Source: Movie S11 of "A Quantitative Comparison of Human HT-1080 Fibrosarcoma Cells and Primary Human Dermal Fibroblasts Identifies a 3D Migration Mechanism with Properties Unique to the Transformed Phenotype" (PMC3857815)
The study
The authors compare the shape, adhesion, cytoskeleton and movement of tumour-derived HT-1080 cells with those of normal fibroblasts. For 3D culture, cells are embedded in a poly(ethylene glycol) hydrogel ("synthetic ECM") whose crosslinks can be cut by matrix metalloproteinases and which carries RGD adhesion peptides. The mesh is only tens of nanometres wide.

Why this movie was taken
It is a closer view of an individual HT-1080 cell in the base gel (220 Pa shear modulus, 1000 µM CRGDS) on day 1, after overnight swelling. No inhibitor or fluorescent marker is mentioned; the frames are a single greyscale panel that looks like transmitted light. The caption does not say whether it is one focal plane or a projection. Frames are 15 min apart; the printed clock (Hr:Min) runs from 00:00 to 07:15. Scale bar 50 µm.

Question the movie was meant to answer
What shape does an HT-1080 cell have in this gel over several hours, and does its position change?

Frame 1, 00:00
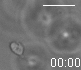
An HT-1080 fibrosarcoma cell sits enclosed on all sides by a synthetic matrix whose mesh, at tens of nanometres, is far too fine for a cell body or nucleus to squeeze through. To change shape or advance, such a cell has to make room, either by cutting the peptide crosslinks with matrix metalloproteinases or by deforming the soft 220 Pa gel. Its integrins can grip the tethered RGD peptides, while actin polymerisation pushes the membrane outward and actomyosin contraction pulls the body in or raises pressure that can drive blebs. The balance among adhesion, contractility and proteolysis should decide whether the cell spreads into a spindle, as fibroblasts typically do in 3D, or stays compact, and whether it moves; the movie follows this over about seven hours.

After a night in the gel, the cell in focus is compact but not spherical: a smooth oval roughly 25 by 15 µm, with a notch in one flank and a faint small bump just beyond one end. It has no long processes. The notch could be a cleft between lobes or bulges of the cortex, and the bump a small protrusion or debris; one frame cannot settle either. The blurred rings nearby are probably other cells at different depths, so their shapes cannot be read.

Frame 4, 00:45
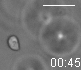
The HT-1080 cell is crawling through the gel while staying compact: its body advances about 10 µm in 45 min without extending long processes. A small speck in the gel barely shifts, and neighbouring out-of-focus cells move in different directions, so this is real migration rather than drift. The cell moves away from the end that carried the bump. That bump becomes a short pointed tail at 00:15, shrinks by 00:30 and is gone by 00:45, so it was probably the trailing edge rather than debris. Rear adhesions to RGD probably let go as actomyosin contraction pulled the tail in.

At the front, a rounded lobe appears at 00:30, and by 00:45 the cell has a broad, smooth front tapering toward the rear. The lobe could be a pressure-driven bleb or a blunt actin-driven protrusion; 15-min sampling cannot distinguish them. The flank notch was gone by 00:15, suggesting a transient contour. Whether the cell cuts crosslinks, pushes the soft gel aside or uses an existing space is not shown.

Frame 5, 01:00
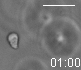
The HT-1080 cell keeps moving in the same direction, with its front now leading its rear. The broad front advances about 5 µm in 15 min and the narrowing rear follows by only 2-3 µm, so the body lengthens slightly into a teardrop. The small speck in the gel stays nearly still, and the large out-of-focus neighbour's centre shifts the opposite way, which again argues against drift.

A shallow indentation has formed on one flank, where the rounded front meets the tapered rear. The textured interior, perhaps including the nucleus, moves forward with the body. Actomyosin contraction is probably squeezing the rear and driving cytoplasm into the front, while remaining RGD adhesions may slow the tail. The indentation could instead mark a tight spot in the gel or the neck of a front lobe. The front is still smooth and blunt, without long processes, which fits either a bleb or a broad actin-driven protrusion.

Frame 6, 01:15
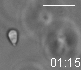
The HT-1080 cell's rear is now catching up with its front. The rounded front advances another 5 µm or so in 15 min, while the main body pulls forward about 7 µm at the back, leaving a small, narrow nub trailing at the tip. The speck in the gel stays put, so the cell is still migrating.

Actomyosin contraction is probably drawing the rear in, while the nub may be a bit of membrane still held by RGD adhesions, much like the tail at 00:15. It could also be a retraction remnant. The flank indentation has smoothed into a clean teardrop, so it was probably a transient contour, although the body may simply have moved past a tight spot in the gel. The cell still advances with a blunt front and no long processes.

The large out-of-focus neighbour's pattern has become elongated and uneven, suggesting that it too changed shape, orientation or depth.

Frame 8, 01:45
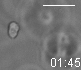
The HT-1080 cell first pulls in its rear and then pushes out a new front lobe, so it advances in steps while staying compact. By 01:30 the trailing nub is gone and the rear has moved forward about 9 µm, against about 6 µm at the front, so the teardrop shortens into a rounded oval. By 01:45 the front has gained another 6 µm and the rear only about 4 µm, lengthening the cell again. The loss of the nub fits release of a last rear adhesion, with actomyosin drawing the membrane in.

The new lobe bulges to one side, with a notch behind it and the textured, possibly nuclear, region in the rear half. A similar indentation appeared at 01:00 farther back in the gel, so a single fixed tight spot is unlikely to explain both; a recurring neck behind each lobe fits better. The cell's weaker contrast suggests a small change in depth. The nearby ring-shaped cell barely moves, which argues against drift.

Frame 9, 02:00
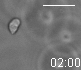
The HT-1080 cell is now steering: its axis tilts toward the side where the lobe bulged at 01:45, and the body follows. Front and rear both advance about 6 µm in 15 min, so the cell hardly changes length, while the textured, possibly nuclear, region moves about 7 µm and comes to lie nearer mid-body. Cytoplasm has probably flowed into the lobe, making it the new leading end. The flank notch has flattened as the body passed forward, consistent with a temporary neck behind a lobe.

The rear has sharpened from rounded to pointed, probably because actomyosin contraction is narrowing it while a few RGD adhesions still hold the tip. No long processes form.

The ring-shaped neighbour stays nearly still, arguing against drift. The large out-of-focus pattern has separated into a small ring and a broader shadow roughly 40 µm away. The elongation noted at 01:15 may therefore have been two cells overlapping at different depths; a division of one neighbour is also possible, and the defocus cannot settle it.

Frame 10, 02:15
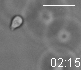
The HT-1080 cell keeps migrating and turning toward the side it steered to at 02:00, now by pulling its main body forward and leaving a narrow tail. The rounded front advances about 5 µm in 15 min, while the textured, possibly nuclear, region moves about 7 µm. The rear tip advances about 6 µm, so overall length barely changes. The pointed rear becomes a smooth, broad body with a nub a few micrometres long.

This resembles the nub at 01:15, suggesting that the rear repeatedly narrows before it retracts. Probably actomyosin contraction drives cytoplasm and nucleus forward while a few RGD adhesions hold the tip; a membrane retraction remnant would look similar. The flank is smooth again and no new lobe is visible, so the turn is still expressed through the whole body.

The small ring that separated from the shadow at 02:00 shifts about 3 µm sideways, while the other ring hardly moves, so uniform drift cannot explain the focused cell's advance.

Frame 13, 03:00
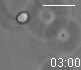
The HT-1080 cell completes another rear retraction and rounds up while it keeps migrating. Its body advances about 11 µm in 45 min, but steps shrink from roughly 4-5 to 3 µm per 15 min. The rear nub still trails at 02:30, as the body behind the front contracts, and is gone by 02:45. Overall length falls from about 24 to 15 µm, leaving a nearly round cell. Actomyosin contraction and loss of the last RGD-bound rear adhesions would explain this sequence, the third tail or nub to disappear.

By 03:00 the cell is slightly elongated again toward its direction of travel, with a blunt corner at the front, perhaps a new protrusion starting. A faint irregularity beside its leading flank could be an out-of-focus protrusion. The smaller outline may partly reflect tilting into depth; rounding before division is possible, but nothing here shows mitosis. One ring-shaped neighbour shifts about 2 µm in a different direction and the other barely moves, so drift cannot explain the advance.

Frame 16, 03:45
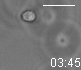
The HT-1080 cell pauses, rounds up and then sets off again in a slightly different direction, with no long processes. It advances about 5 µm by 03:15 as a smooth oval and only 1-2 µm by 03:30, when it is almost circular. By 03:45 its front gains another 5 µm or so and its rear about half that, stretching the body to roughly 20 µm.

The textured, possibly nuclear, region now lies in the rear half behind a smoother front, so cytoplasm has probably moved into a new blunt protrusion before the rear contracts. The heading swings by roughly 45° from 03:00 to 03:45 and ends pointing toward the ring-shaped neighbour. Rounding may help the cell repolarise, but it turned by nearly 60° between 01:30 and 02:30 while still teardrop-shaped, so rounding up is not required for a turn. Continued migration and visible internal texture weaken the mitotic-rounding idea. The larger outline may partly reflect refocusing, since the gel speck also fades.

The small out-of-focus ring shifts about 8 µm almost at right angles, while the nearer ring moves only 1-2 µm, which argues against shared drift.

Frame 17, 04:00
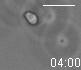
The HT-1080 cell repolarises while it moves: its long axis swings by roughly 45°, and its body advances about 5 µm into a heading that now passes beside the ring-shaped neighbour instead of toward it. The path bends in the same sense as it did over the previous half hour, so this continues a turn already under way. The cell is now a teardrop about 23 µm long, with a broad, smooth front and a freshly pointed rear, so the near-round phase has given way to a clear front and back.

The textured, possibly nuclear, region stays in the rear half behind a smoother front. Probably a blunt protrusion formed on the flank and cytoplasm filled it, while actomyosin narrowed the rear around remaining RGD adhesions. Softer or already cut gel on that side could also have guided the turn.

The ring-shaped neighbour keeps the uneven pattern it has had from the start and barely moves. The small ring moves only about 1 µm, so drift cannot explain the cell's advance.

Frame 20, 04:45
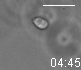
The HT-1080 cell migrates steadily again, advancing 16-17 µm in 45 min at 5-6 µm per step and passing beside the ring-shaped neighbour. The gel speck, visible again by 04:15, then stays put, so this is not drift.

At 04:15 the pointed rear has rounded, and a cleft crosses the body between a smooth front lobe and a textured rear. This could look like cytokinesis, but by 04:30 the cleft has gone and a single body has a shallow dent in its opposite flank. A temporary neck behind a new lobe fits better, with cytoplasm flowing forward before the nucleus follows; a membrane fold or local gel constriction is also possible.

By 04:45 the flank is smooth and the rear pointed again, while a round structure with a dark centre, probably the nucleus and a nucleolus, lies in the rear half. That argues against mitosis. The long axis has rotated closer to the direction of travel, and the cell still has no long processes.

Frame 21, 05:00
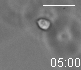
The HT-1080 cell goes through another rear-retraction phase, shortening while it keeps migrating on nearly the same heading. Its rear advances about 7 µm and its front only 3-4 µm, so the body contracts from roughly 23 to 19 µm. The probable nucleus, with its dark centre, moves about 6 µm and stays in the rear half, carried along with the body. Actomyosin contraction is probably pulling in the rear as RGD adhesions release, while protrusion at the front slows. A short point persists at the rear, perhaps a remaining attachment.

The leading side has become blunter and more angular, which could reflect a broad new protrusion, resistance from the gel or a slight tilt in depth. The cell still has no long processes.

The gel speck barely moves, while the out-of-focus ring with a dark centre shifts 4-5 µm almost at right angles and opens into a horseshoe. That neighbour is probably moving too, although a change of depth or tilt could alter its pattern.

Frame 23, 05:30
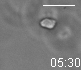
The HT-1080 cell switches back from rear retraction to protrusion, starting from a small bud at its front. At 05:15 a rounded lobe about 4 µm across stands out from the leading edge beside a sharp notch, while the body moves only 2-3 µm. By 05:30 the notch has filled and the front has become broad and two-cornered. The front gains about 5 µm in this second step and the rear about 2 µm, stretching the body from roughly 20 to 24 µm.

Local actin polymerisation or a pressure-driven bleb could have started the lobe, with cytoplasm then widening it. The bud supports reading the angular front at 05:00 as early protrusion, though gel resistance could still shape it. The probable nucleus follows, moving about 2 then 4 µm, and still lies behind the front; the flanks are slightly pinched there.

The gel speck shifts only about 1 µm. The ring-shaped neighbour moves 3-4 µm sideways and its outline closes again, so the horseshoe was transient.

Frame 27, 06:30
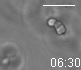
The HT-1080 cell stalls, then turns by pushing out a new front and pouring much of its volume into it. By 05:45 the rear has pulled in 4-5 µm and the front under 2 µm, and the body then barely advances until 06:15. Its front goes flat and ragged at 06:00, and at 06:15 a cluster of small rounded lobes reaches about 10 µm obliquely forward. By 06:30 this has become a broad, smooth lobe, while the rear shrinks to a 13 µm ball and the cell stretches to about 32 µm.

The clustered lobes favour pressure-driven blebbing here, with actomyosin squeezing cytoplasm through a neck, though actin may also push. The clefts may mark gel constrictions or membrane folds. Cytokinesis is unlikely, since the probable nucleus is still visible at 06:15; its position is now unclear. The ring-shaped neighbour entering focus could contribute, but its faint haze remains beyond the lobe. Another cell enters the field, out of focus.

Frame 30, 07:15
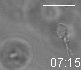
The HT-1080 cell finishes pouring itself into its new front, stalls, then advances again with a long, thin, branched process ahead of it. By 06:45 the 13 µm rear ball has emptied, leaving one teardrop with a narrow tail. That rules out cytokinesis at 06:30 and supports a temporary neck, with actomyosin probably squeezing the rear. The body hardly moves until 07:00. By 07:15 the tail has gone from view and the front gains about 3 µm.

The process runs at least 30 µm from the leading end and forks. A faint nub there at 06:45 and a clear stub about 8 µm long at 07:00 suggest it was already growing. Its thick base keeps its place as the cell front closes on it, as an anchored process would. However, the cell's faded outline and the neighbours' altered rings suggest a focus shift, so the process may be older, and the earlier "no long processes" holds only for the plane then in focus. It is probably an actin-rich protrusion gripping RGD and perhaps guiding local proteolysis. It could belong to the adjacent cell, although HT-1080 cells extend similar fine, forking processes from their leading end in a related gel (the study's Movie S6). A compact body can thus advance behind fine processes.

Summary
The HT-1080 cell migrates by repeatedly pushing out a blunt front, moving its body into it and then retracting the rear. To do this in a mesh only tens of nanometres wide, it must cut crosslinks, deform the gel or follow an existing space; RGD adhesion and actomyosin contraction probably supply grip and force. This movie reports none of these directly, but in the study's companion movies of the same gel most HT-1080 cells stay in place with an MMP inhibitor (Movie S1) and move much less with a myosin II inhibitor (Movie S10). Its rear retracts from tails or nubs by 00:45, 01:30 and 02:45, while a front lobe bulges at 01:45. The cell becomes nearly round around 02:45-03:30, then forms a clear front and rear and has turned by 04:00. It travels steadily past a neighbour at another depth until 04:45, and shortens at 05:00. A small bud starts the next extension at 05:15. After stalling near 06:00, it sends clustered lobes forward at 06:15 and stretches to about 32 µm at 06:30, with the rear emptied by 06:45. At 07:15 its oval body lies behind a thin, forked process. A small speck in the gel shifts steadily by only about 2 µm per hour, roughly matched by the nearest neighbour, so slow drift adds little to the cell's movement.

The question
The cell is mostly compact, switching between oval, teardrop and nearly round shapes about 15-25 µm long, with a brief lobed stretch at 06:30. It clearly changes position: its centre ends about 73 µm from its start in the image, or about 60 µm relative to the slowly drifting gel speck. Its curved path is roughly 120 µm long, averaging about 16-17 µm per hour with pauses. The frames at 00:00, 01:45, 03:00, 05:00 and 07:15 show this. The movie answers the position question clearly and the shape question partly. The branched process at 07:15 shows that fine extensions could be missed out of focus, and depth movement is unmeasured. One cell cannot represent the population.

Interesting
First, lobes and temporary necks precede body advance (01:45, 04:15, 06:15-06:30), with the textured, probably nuclear, region behind them where it can be made out; its place at 06:30 is unclear. This suggests pressure-driven movement with the nucleus as a bottleneck, as nuclear stiffness is for other cancer cells in tight pores (PMC6015082). The sequence is fairly certain, the mechanism is not. Fast 3D imaging of actin, membrane and nucleus, with myosin II or Arp2/3 inhibition, would test it.

Second, a forked process at least 30 µm long joins a compact body at 07:15, and a stub at its base is already clear at 07:00. It could probe, grip or locally cut the gel ahead. I am moderately sure it belongs to this cell, but unsure when its full length formed. Membrane-labelled z-stacks, followed by ablation of the process, would test its origin and role.

Third, the cell rounds up around 03:30 and turns by roughly 60° before 04:00, which could mean that losing polarity allows a new heading. Yet it turned about as far between 01:30 and 02:30 while keeping a teardrop shape, so rounding is not needed for turning. Many tracked cells with a polarity reporter, plus labelled gel and MMP inhibition, would separate internal repolarisation from guidance by softer or cut matrix.

